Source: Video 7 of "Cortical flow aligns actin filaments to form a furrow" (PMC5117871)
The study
The authors film the actomyosin cortex, the thin filament network under the cell surface, in living one-cell C. elegans embryos. They measure actin filament orientation, cortical movement and cell outline, and compare them with a physical model, to ask how filaments become organised where furrows form.

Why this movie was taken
It is one of the RNAi perturbations. Mothers were fed for 14 hr with RNAi against mlc-4, the regulatory light chain of non-muscle myosin, to partly reduce myosin function. The embryo expresses Lifeact::mKate2 (labels actin filaments) and endogenously tagged NMY-2::GFP (non-muscle myosin II). There are three greyscale panels of the same embryo: left, Lifeact in a medial plane; centre, NMY-2::GFP in the cortical plane; right, Lifeact in the cortical plane. Spinning disk confocal; embryo slightly compressed on an agar pad. The printed clock (min:s) runs from 00:00 to 26:28, about 4 s per distinct frame (calculated from the clock). Scale bar 10 µm. The embryo's orientation is not stated for this movie.

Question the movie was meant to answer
With mlc-4 reduced, how do cortical actin and myosin look and move over time, and does the cell outline change, and where?

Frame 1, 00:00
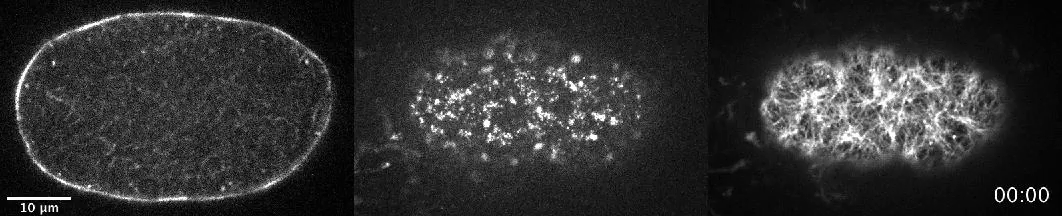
The one-cell embryo carries a thin actomyosin cortex under its membrane, in which NMY-2 motors pull on crosslinked actin filaments and generate tension. NMY-2 needs its regulatory light chain, MLC-4, whose phosphorylation downstream of RHO-1 activates the motor. In unperturbed zygotes, a cue from the sperm centrosome lowers contractility at the future posterior, and cortex flows toward the anterior. Where the flow converges, it compresses the network and can align filaments around the circumference, first at the transient pseudocleavage furrow and later at the cytokinetic ring. Partial MLC-4 depletion asks how much of this flow, alignment and ingression depends on myosin activity.

At this moment the cortex looks unpolarised. NMY-2 still reaches it and clusters into foci scattered along the whole visible surface, so depletion has not abolished myosin assembly, though foci alone do not show how much force they produce. Actin forms a dense mesh with bundles and star-like condensations pointing in many directions, with no circumferential band. In the medial plane the cortex is a thin, continuous layer around a nearly smooth oval, without a furrow. This probably precedes strong polarising flow, but a single frame cannot separate an early stage from weakened contractility.

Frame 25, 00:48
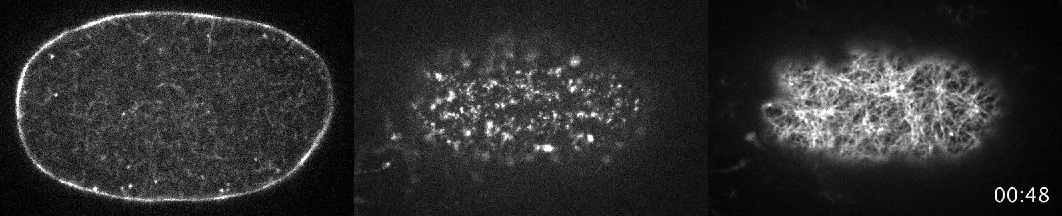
The cortex is remodelling locally without yet moving as a sheet. Over these 48 s actin condensations form and dissolve within the mesh: some bright patches and a thick bundle disperse within roughly 10-30 s, while one mid-cell aster sharpens at about 00:32 and then shrinks, barely shifting along the long axis. In other work on these zygotes, RHO-1 pulses drive short-lived myosin foci, and the RHO-1 pulses continue when myosin activity is reduced (PMC5354522). Such pulses could still drive this actin churning, although with MLC-4 reduced, filament assembly and crosslinking may contribute more than motor pulling.

NMY-2 does not keep pace with the actin. Its foci vary in brightness, but their pattern is only partly renewed in 48 s, while the actin pattern is almost completely replaced; in an unperturbed embryo filmed the same way, both are largely renewed. The foci remain spread along the whole visible cortex, with no end clearing. Bundles still point in many directions, and the medial outline stays oval without a furrow. Local actin dynamics therefore survive partial depletion, but no long-range flow or compression that could align filaments is evident yet. Early stage and weakened contractility both remain possible explanations.

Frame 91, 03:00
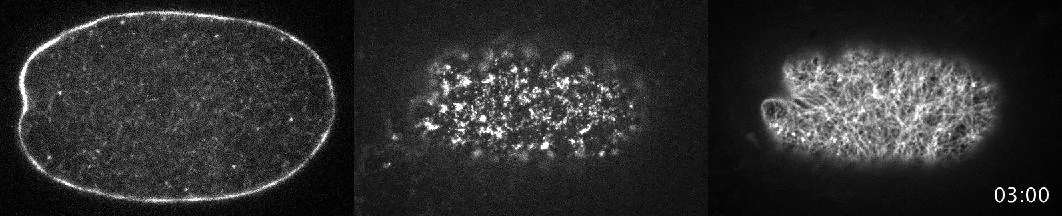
The cortex now bends the cell outline locally, so the partly depleted embryo can still deform its surface. In the medial plane, one pole is nearly smooth until about 01:30, then dimples and deepens gradually to a clear notch by 03:00. In the cortical plane, actin outlines a rounded lobe there, already hinted at by 00:48. Unperturbed zygotes ruffle their contractile cortex, especially anteriorly during polarisation. This is probably a similar ingression, which would make this the anterior end, although local slack or compression of the embryo could also buckle the surface.

Elsewhere, the coarse actin condensations give way to a finer, more even mesh. A few circumferential bundles appear mid-cell around 02:16-02:40, but by 03:00 they have largely dispersed, so no stable alignment has formed. NMY-2 foci still reach both ends of the visible cortex. Medial actin is stronger at the notched pole than opposite, an asymmetry already present at 00:48, so it is not evidence of new polarising flow.

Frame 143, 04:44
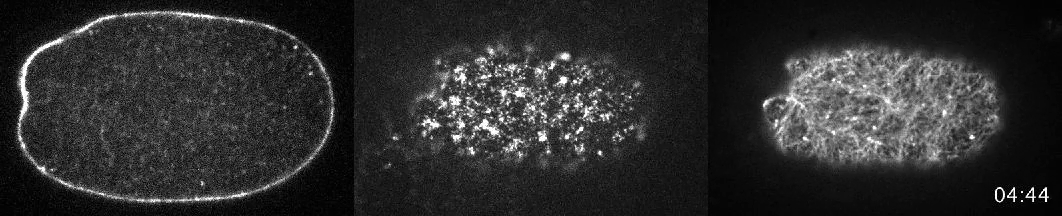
The cortex keeps rebuilding its actin without being carried along the cell. Several NMY-2 clusters can be matched at nearly the same place after 104 s, and foci still reach both ends. Unperturbed polarising flow, at several µm per minute, would have displaced them by many micrometres, so sustained flow of that kind is absent here. The lasting clusters may be weakly active motors that bind actin but pull and turn over slowly, though an early stage is still possible.

Actin changes faster than NMY-2. Circumferential bundles appear mid-cell around 03:36, give way to a multidirectional web by about 04:08, and by 04:44 leave a finer mesh with bright puncta and a few bundles. Without converging flow, nothing seems to hold the filaments in one orientation.

The polar notch persists but becomes somewhat shallower by 04:44, while the cortical lobe shrinks and bundles gather at its neck. The ingression is therefore stalling or partly relaxing, not growing into a furrow.

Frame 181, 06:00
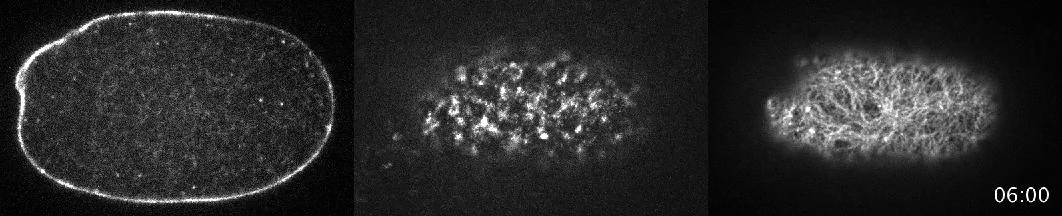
The actin network is coarsening in place: filaments gather into longer, often curved bundles around actin-poor gaps, while the bright puncta seen near 04:44-04:56 become less prominent. The change is gradual, starting around 05:12 and clear by 05:36. One gap toward the notched pole stays in almost the same position from 05:36 to 06:00, so the cortex there is being reorganised without being swept along the cell. Bundles run in several directions, many of them oblique or lengthwise, and no circumferential band forms. Crosslinking and turnover, with weak local pulling by the remaining active NMY-2, could produce this open mesh.

NMY-2 remains clustered across the cortex; its coarser look at 06:00 is mainly a slip in focus. Clusters look sparser and dimmer toward the smooth pole, but this is too slight to call clearing. In the medial plane, actin on one flank of the smooth pole fades by roughly a third to a half while the opposite flank brightens slightly. This may be the first local effect of a polarity cue, although a small tilt of the cell would look similar.

The polar indentation shrinks to a small, shallow kink and the cortical lobe becomes less distinct, supporting relaxation of this ingression.

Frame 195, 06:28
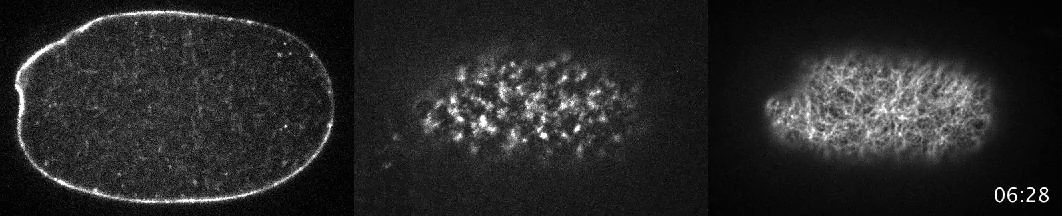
The coarse actin mesh proves short-lived: the cortex refills its gaps while NMY-2 stays put. The large actin-poor gap beside the mid-cell aster is still open at 06:08, is crossed by filaments by 06:16, and is mostly filled by 06:24. The aster sharpens around 06:16, with an oblique bundle running from it, then breaks into smaller patches by 06:28. It shifts by less than about 1 µm, so it reorganises nearly in place.

The brightest NMY-2 clusters keep their positions and grouping throughout, which strengthens the earlier contrast between persistent motor clusters and faster-changing actin. New assembly and filament turnover probably close the gaps, since no sheet of cortex is seen moving in; limited local spreading of nearby filaments could contribute.

Remaining bundles are mostly short and point in several directions, without a circumferential band. The shallow polar kink persists with little change, so its relaxation has slowed or paused.

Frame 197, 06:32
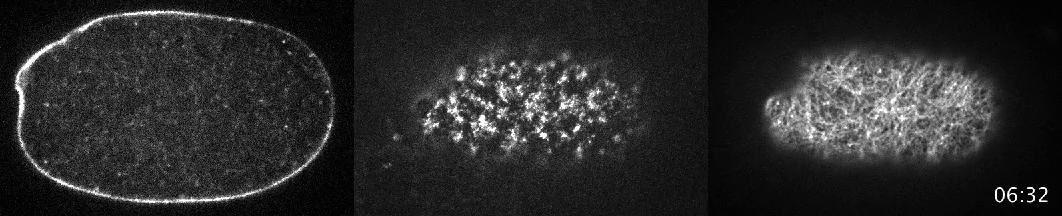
Over these 4 s the cortex stays mechanically quiet: the actin network changes in detail but is not carried along the cell. The oblique bundle, its branching point and the larger mid-cell actin patches keep their positions, while a few small actin puncta brighten between them. These may be brief local assembly or gathering of filaments, but one short step cannot separate that from flicker. Filaments still run in many directions, and no circumferential alignment begins.

NMY-2 clusters also hold their places. Their broad patches now resolve into groups of finer foci, probably because the cortex is in sharper focus rather than because myosin has been recruited or broken up. This supports the earlier suspicion that the coarse look at 06:00 was partly focal, so NMY-2 cluster size is a poor guide to motor activity here.

The shallow polar kink persists without measurable deepening, so there is still no sign of a growing furrow.

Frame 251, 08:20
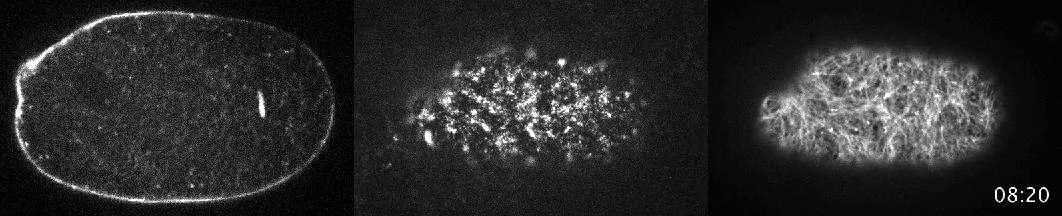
The cortex now starts to move as a sheet toward the notched pole. NMY-2 foci are almost stationary until about 07:30, then accelerate together, and by 08:20 reach about 1.4 µm/min near the notch and 2.6 µm/min in the opposite half. Because the whole field moves one way and the smooth-pole half moves fastest, this is the expected pattern of polarising flow directed to the anterior, with the notch at the anterior end. Medial actin fades at the same time along the smooth pole, which also suggests that contractility is falling there.

The maternal pronucleus probably comes into view as well: a round Lifeact-poor zone about 6 µm wide appears roughly 12 µm from the notched pole from about 07:10, supporting that orientation. At the notch, a second shallow, actin-rich dimple develops beside the old kink from about 07:08, and the cortical lobe is more pinched at its neck by 08:20. The even mesh reopens into actin-poor gaps bordered by bundles, mostly oblique or branching, with no stable circumferential band, and NMY-2 foci still cover the cortex.

Deep in the posterior half, a Lifeact-positive rod about 4 µm long appears between 07:44 and 08:00, then shifts by a few µm and rotates. It is probably a dense actin bundle that assembled or drifted into focus; its identity is unresolved.

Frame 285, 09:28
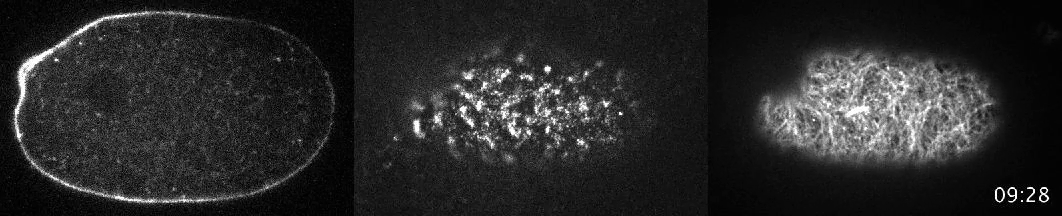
The cortex is flowing steadily toward the anterior, notched pole. Over these 68 s NMY-2 foci across the field move together, by about 2 µm in the anterior half and more than 3 µm in the posterior half, while the cell outline stays put. The speed reaches about 2 µm/min anteriorly and 3 µm/min posteriorly. An unperturbed embryo filmed the same way reached 6-9 µm/min with a much steeper drop toward the anterior, so partial MLC-4 depletion slows the flow and makes its convergence gentle, but does not abolish it.

Polarisation of the cortex follows. Medial actin at the posterior pole falls to a small fraction of its earlier level while the anterior pole stays bright and thick, and the lobe's neck sharpens. Filaments show only a weak circumferential bias in the posterior half, and short circumferential bundles persist mid-cell without forming a band, as expected if compression is too weak to align the network strongly.

The maternal pronucleus becomes clearer and moves inward by about 2 µm, opposite to the cortex.

The deep rod shrinks and leaves the medial plane by 08:56. By 09:16 a similar rod lies at the cortical plane and moves about 2 µm in 12 s, several times faster than the cortex around it, so it is probably not anchored there; whether it is the same rod is unclear.

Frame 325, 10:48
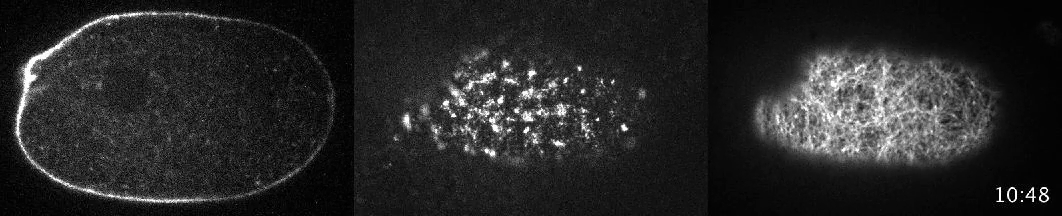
Anterior-directed flow continues across the whole cortex at nearly its full speed, about 1.5-2 µm/min anteriorly and 2.5-3 µm/min posteriorly. An NMY-2 focus near the posterior pole moves about 3 µm between 09:44 and 10:48, and the lobe cluster continues by about 1.5 µm. Because the posterior half supplies cortex faster than it is replaced, NMY-2 and actin begin to thin there: cortical NMY-2 falls by roughly a quarter to a third, although scattered foci remain, so clearing is only partial.

Arriving cortex may be compressing against the notch. From about 10:24 its actin-rich rim folds, forming a small two-lobed infolding by 10:48, while closely spaced circumferential bundles appear in the lobe and a weak circumferential bias develops in the anterior cortex. This fits compression-driven alignment, although folding alone could also create stripes. Mid-cell filaments remain multidirectional, with no pseudocleavage furrow.

The maternal pronucleus grows to about 8 µm and shifts about 3-4 µm inward, opposite to the cortex. Early pronuclear migration or returning cytoplasmic flow would explain this.

The rod travels about 4 µm toward the notch in 24 s, faster than NMY-2, then disappears by 10:08, supporting weak or no cortical anchorage.

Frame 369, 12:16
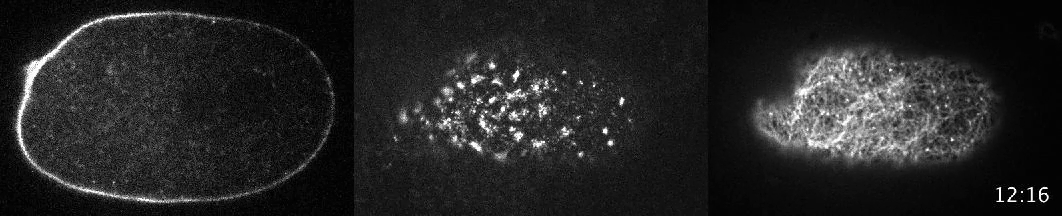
The maternal pronucleus is migrating to the paternal one, slowly and then fast. The Lifeact-poor disc moves inward by about 3-4 µm between 10:48 and 11:44, then covers roughly 5 µm more within about 15 s, crossing mid-cell by 12:00. A second Lifeact-poor disc, probably the paternal pronucleus, becomes visible from about 11:12 some 13 µm from the smooth pole. By 12:16 the two lie side by side in the posterior half, nearly touching. In other zygotes, dynein pulls the maternal pronucleus rapidly along sperm-aster microtubules, so this strongly supports a posterior smooth pole.

The cortex is far slower and is decelerating: posterior NMY-2 flow falls from about 2.4 to 1.5 µm/min, with one focus drifting anteriorly by about 2 µm from 11:20 to 12:16. NMY-2 clusters become sparser posteriorly and cortical actin also thins there, so the embryo has polarised its cortex, but without complete clearing.

The anterior infolding opens by 11:04 into a thick actin-rich kink, and the lobe narrows and loses its circumferential stripes, so the weak anterior alignment is not maintained as the flow slows. Mid-cell actin gains bright puncta from about 11:32 and oblique bundles, but no circumferential band or pseudocleavage furrow.

A rod reappears deep near the notch and moves roughly 3 µm inward from 11:44 to 12:00, in the same direction as the pronucleus, perhaps carried by cytoplasmic flow.

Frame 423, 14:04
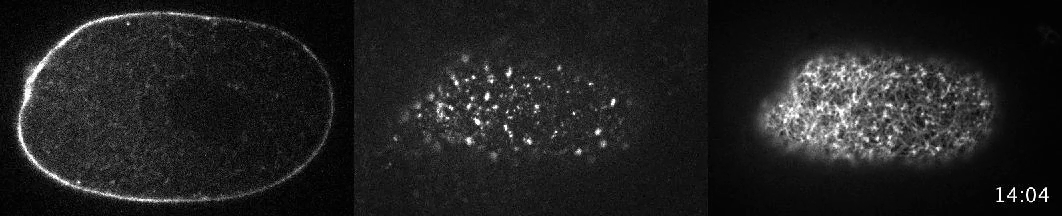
The pronuclei meet and the cortex is leaving its polarising phase. The two Lifeact-poor discs come into contact at about 12:30-12:50, roughly two-thirds of the cell length from the anterior pole. They then form one elongated zone over 10 µm wide, which has moved about 3 µm toward mid-cell by 14:04, probably the start of centration.

Cortical flow stops over the same period. Posterior NMY-2 foci move anteriorly by roughly 1-1.5 µm, mostly before 13:00, and all regions are nearly stationary by about 13:20. Oblique actin bundles dissolve by about 12:52; from 13:12 actin instead gathers into small, short-lived-looking clumps over a fine mesh, clearest by 14:04. NMY-2 foci become fewer, smaller and dimmer, gradually, though bleaching may add to the dimming. Unperturbed zygotes undergo a similar shift around pronuclear meeting, as RHO-1-driven foci give way to finer, CDC-42-dependent cortex. The anterior cortex holds about twice as much actin as the posterior, so the slow flow has left a polarised cortex.

Meanwhile, the anterior kink flattens into a smooth, actin-rich crescent, and the lobe's neck widens. Weakening contraction could explain this, and no circumferential band or pseudocleavage furrow forms.

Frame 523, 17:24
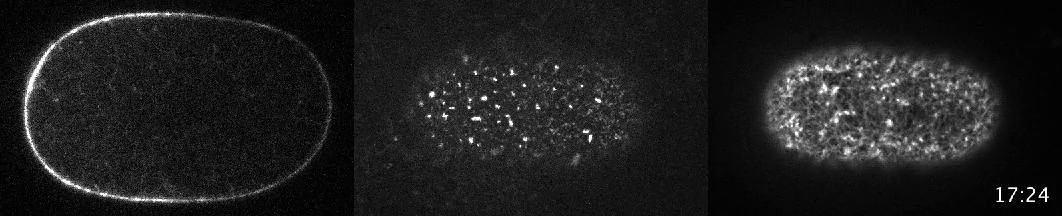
The embryo has probably left its polarising phase and is heading into mitosis. The joined pronuclei shift from just posterior of mid-cell to the centre by about 15:12, showing pronuclear centration; their Lifeact-poor zone then fades gradually and is barely distinct by 16:48. Nuclear envelope breakdown would let cytoplasm mix into it, although defocus or bleaching could also hide it.

Meanwhile the anterior cortex finishes relaxing. The last medial flattening rounds out and the cortical lobe merges into an even oval by about 16:16, so the earlier ingression was reversible and was not a developing cleavage furrow. Medial actin stays thicker anteriorly than posteriorly, so this asymmetry outlasts the deformation.

Large NMY-2 clusters persist. Anterior and mid-cell ones stay still, while those in the posterior third creep anteriorly by about 2 µm in 200 s, reaching roughly 1.3 µm/min after 16:40. Weak contractility gradients therefore still act posteriorly, although the main flow is over. From about 16:16 fine NMY-2 foci also populate the posterior half, perhaps through new recruitment or sharper focus, which argues against lasting posterior clearing. Actin puncta give way to coarser clumps and short, variously oriented bundles over a fine mesh, still without a circumferential band.

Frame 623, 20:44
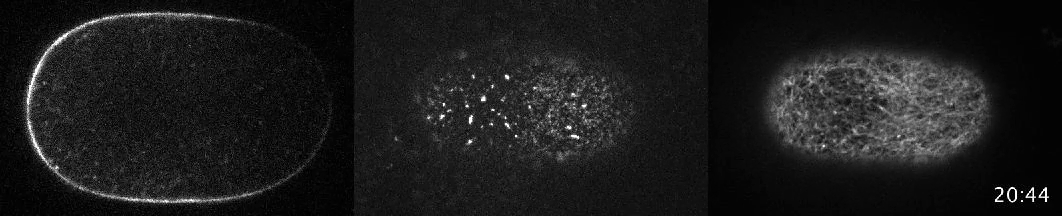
The embryo is probably entering anaphase and switching on cytokinetic contractility. Actin clumps persist through 19:04, then dissolve within about 30 s; by 20:08 a fine filament web covers the cortex. By 20:44 long filaments are dense from mid-cell to the posterior pole, while the anterior cortex opens an actin-poor area.

Fine NMY-2 foci multiply and brighten over the same mid-to-posterior region from about 19:36. The large anterior clusters stay sharp while few fine foci join them, so regional recruitment now explains the posterior foci better than focus does. In other zygotes, anaphase spindle signals activate RHO-1 around the equator, driving formin-dependent actin assembly and myosin recruitment. That probably happens here, over a broad zone rather than a narrow ring.

Cortical flow restarts with this recruitment. The slow posterior creep dies away by about 19:00; from about 20:00 posterior foci move anteriorly again, faster than before, reaching 2-3 µm/min by the end of the interval while anterior clusters move under 1 µm/min. Posterior filaments run more lengthwise and obliquely than around the cell, and the medial outline shows no furrow. New filaments, motors and converging flow therefore arrive before any circumferential alignment or ingression.

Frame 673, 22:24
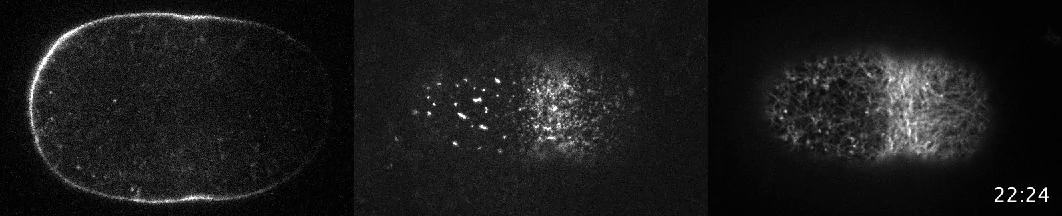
The embryo is now assembling a cytokinetic ring and starting to furrow, so the broad contractile zone of the last note narrows rather than staying diffuse. Until about 21:36, posterior actin filaments are long and mostly oblique or lengthwise, while the anterior cortex thins to a sparse web with puncta. The boundary between them then sharpens, and by 22:08-22:24 dense, largely circumferential bundles form a band along it near mid-cell.

Converging flow accompanies this switch. Posterior NMY-2 foci move anteriorly by about 3-5 µm, at 2.5-4 µm/min, while clusters ahead of the band move the same way by only 1-2 µm, so cortex piles up and shortens where the band forms. This is as fast as or slightly faster than the earlier polarising flow and close to the maximum of about 4.5 µm/min reported in unperturbed embryos at this stage (PMC7546906). Compression by flow could therefore turn lengthwise filaments into circumferential ones. Fine NMY-2 foci also concentrate in the band, and local RHO-1-driven recruitment probably contributes; in other zygotes, rings still form when long-range flow is strongly reduced (PMC7546906), so flow need not be the only cause.

In the medial plane, shallow dimples appear from about 21:52 and lie on both flanks, level with the band, by 22:24. Unlike the earlier one-sided polar folds, this paired equatorial ingression looks like true cytokinesis. The remaining myosin activity can therefore start furrowing; whether it can complete it is unknown.

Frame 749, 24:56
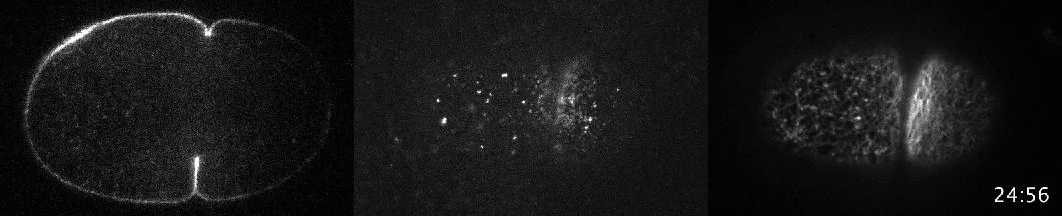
The embryo is now in active cytokinesis, and its furrow ingresses much faster on one flank than the other. The equatorial actin band narrows until about 23:40 into tightly packed, mostly circumferential bundles, while paired medial notches deepen. One then becomes a back-to-back, actin-rich fold whose tip lies roughly 8 µm in by 24:56; the opposite notch reaches only about 4 µm. In other zygotes, anillin- and septin-dependent ring asymmetry produces such one-sided closure, so weak myosin need not be its cause.

The cortex now converges on the furrow from both sides. Posterior foci keep moving anteriorly at about 2-3 µm/min, and from about 24:00 NMY-2 clusters just ahead of the furrow, which had been still or drifting anteriorly, turn back toward it at a similar speed. The ring is therefore pulling in neighbouring cortex.

The furrow crosses the cortical plane from the deep side at about 24:08 and spans it by 24:32. The dark cleft and declining NMY-2 there mainly mean that the ring has moved inward, out of focus, rather than disassembled. Aligned bundles remain along the posterior lip.

The thick anterior actin crescent shifts from the pole toward the lagging flank. In other zygotes, ring constriction drives circumferential flow from the leading to the lagging edge, and compressed embryos also rotate their cortex (PMC12013513); either could explain it. Residual contractility therefore sustains alignment and ingression, but closure remains incomplete.

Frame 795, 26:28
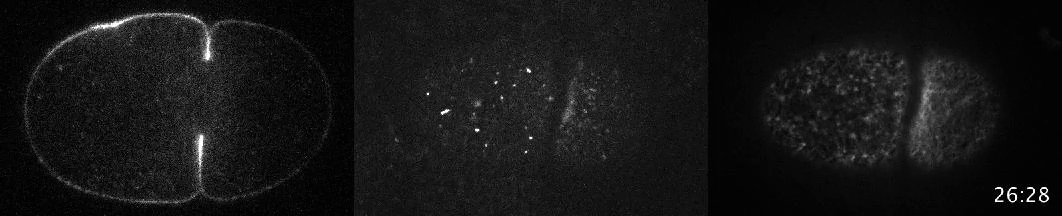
The contractile ring is still closing, and the lagging side now ingresses as fast as the leading one. Over 92 s both folds lengthen steadily by roughly 4 µm, so their tips lie about 8 and 12 µm in from the surface, with bright actin at their inner ends. The earlier one-sidedness therefore reflects a delayed start on one flank, not lasting failure there. About 12 µm of opening remains in this plane when the movie ends, so partial MLC-4 depletion permits deep ingression, but completion is not shown.

Cortex from both sides is being drawn toward the furrow. NMY-2 clusters on the anterior side close to it move about 2-5 µm toward it, and the remaining posterior foci move about 4 µm toward it from the other side, whereas clusters nearer the anterior pole barely move along the axis. The thick actin crescent also shifts toward the lagging fold and forms a small surface kink by 26:28.

Circumferential bundles on the posterior lip become fainter and less distinct after 25:12, while NMY-2 thins to a narrow strip there. Filament turnover may contribute, but the lip curving out of focus and bleaching could too.

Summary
In the zygote, NMY-2 motors pull on a crosslinked actin cortex; uneven contractility drives flow, and where flow converges it can compress and align filaments. With MLC-4 partly depleted, NMY-2 still clusters, but until about 07:30 actin remodels in place without sustained flow. One pole, the anterior, folds from about 01:30, partly relaxes by 06:00, deepens again, and rounds out by about 16:16. From about 07:30 the whole cortex flows toward that pole, reaching 2-3 µm/min at 08:20-10:40, then slows and stops by about 13:20. Posterior NMY-2 and actin thin without complete clearing, and no stable circumferential band or pseudocleavage furrow forms. Two Lifeact-poor pronuclei come together at about 12:30-12:50, reach the cell centre by 15:12 and later fade, consistent with approaching mitosis.

From about 19:36, fine NMY-2 foci and then long filaments gather from mid-cell to the posterior, probably through RHO-1 activation, and flow restarts at 2-4 µm/min. A circumferential band and paired notches appear by 22:08-22:24. The furrow ingresses unevenly, drawing in cortex from both sides, and leaves about 12 µm open at 26:28.

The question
The movie answers the descriptive question largely, but the causal one only partly. Before cytokinesis, actin is multidirectional, with only transient or weak circumferential bias; NMY-2 stays clustered and is carried anteriorly as a coherent but slow sheet (00:00, 06:00, 09:28, 12:16). The unperturbed embryo of Video 1 reaches 6-9 µm/min, with a steeper velocity drop, strong mid-cell alignment and a deep pseudocleavage furrow. The outline changes in two places here: a reversible, one-sided anterior fold (06:00, 09:28; gone at 17:24), and an equatorial furrow with aligned bundles (22:24-26:28). Slow, weakly converging flow thus coincides with absent stable early alignment, and faster converging flow at cytokinesis coincides with alignment and ingression, as a compression model predicts. This is one embryo against one control, without a measured knockdown, and in other embryos rings form even when long-range flow is strongly reduced (PMC7546906), so cause is not established. Completion of cytokinesis is not shown.

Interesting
1. The furrow lies about 58% of the cell length from the anterior pole, close to its place in Video 1, so polarity probably survives slow flow. Yet from about 21:00 the imaged cortex becomes actin-poor anteriorly and denser posteriorly, the reverse of Video 1 after cytokinesis. Stronger anterior loss is possible, but the thick anterior crescent also shifts to one flank, so the plane may sample its depleted side. I am confident of the difference, less of its cause. Imaging the whole surface with PAR-6 and PAR-2, and PAR-2 mutants that cannot bind microtubules, would test both.

2. Large NMY-2 clusters persist for minutes and remain bright anteriorly at 26:28, separate from the fine foci recruited at cytokinesis. In Video 1 foci renew within about a minute and the large ones are gone before cytokinesis, while actin turns over about as fast in both. They may be slowly exchanging, poorly active assemblies. Persistence is clear; inactivity is a guess. FRAP, single-molecule tracking and tagged MLC-4 could test it.

3. Lifeact-positive rods about 4 µm long appear intermittently between about 07:44 and 12:00, and one outpaces cortical NMY-2. They may be unanchored actin bundles carried by cytoplasmic flow; confidence is low. Volumetric imaging with another actin probe, plus tracked yolk granules, would test this.

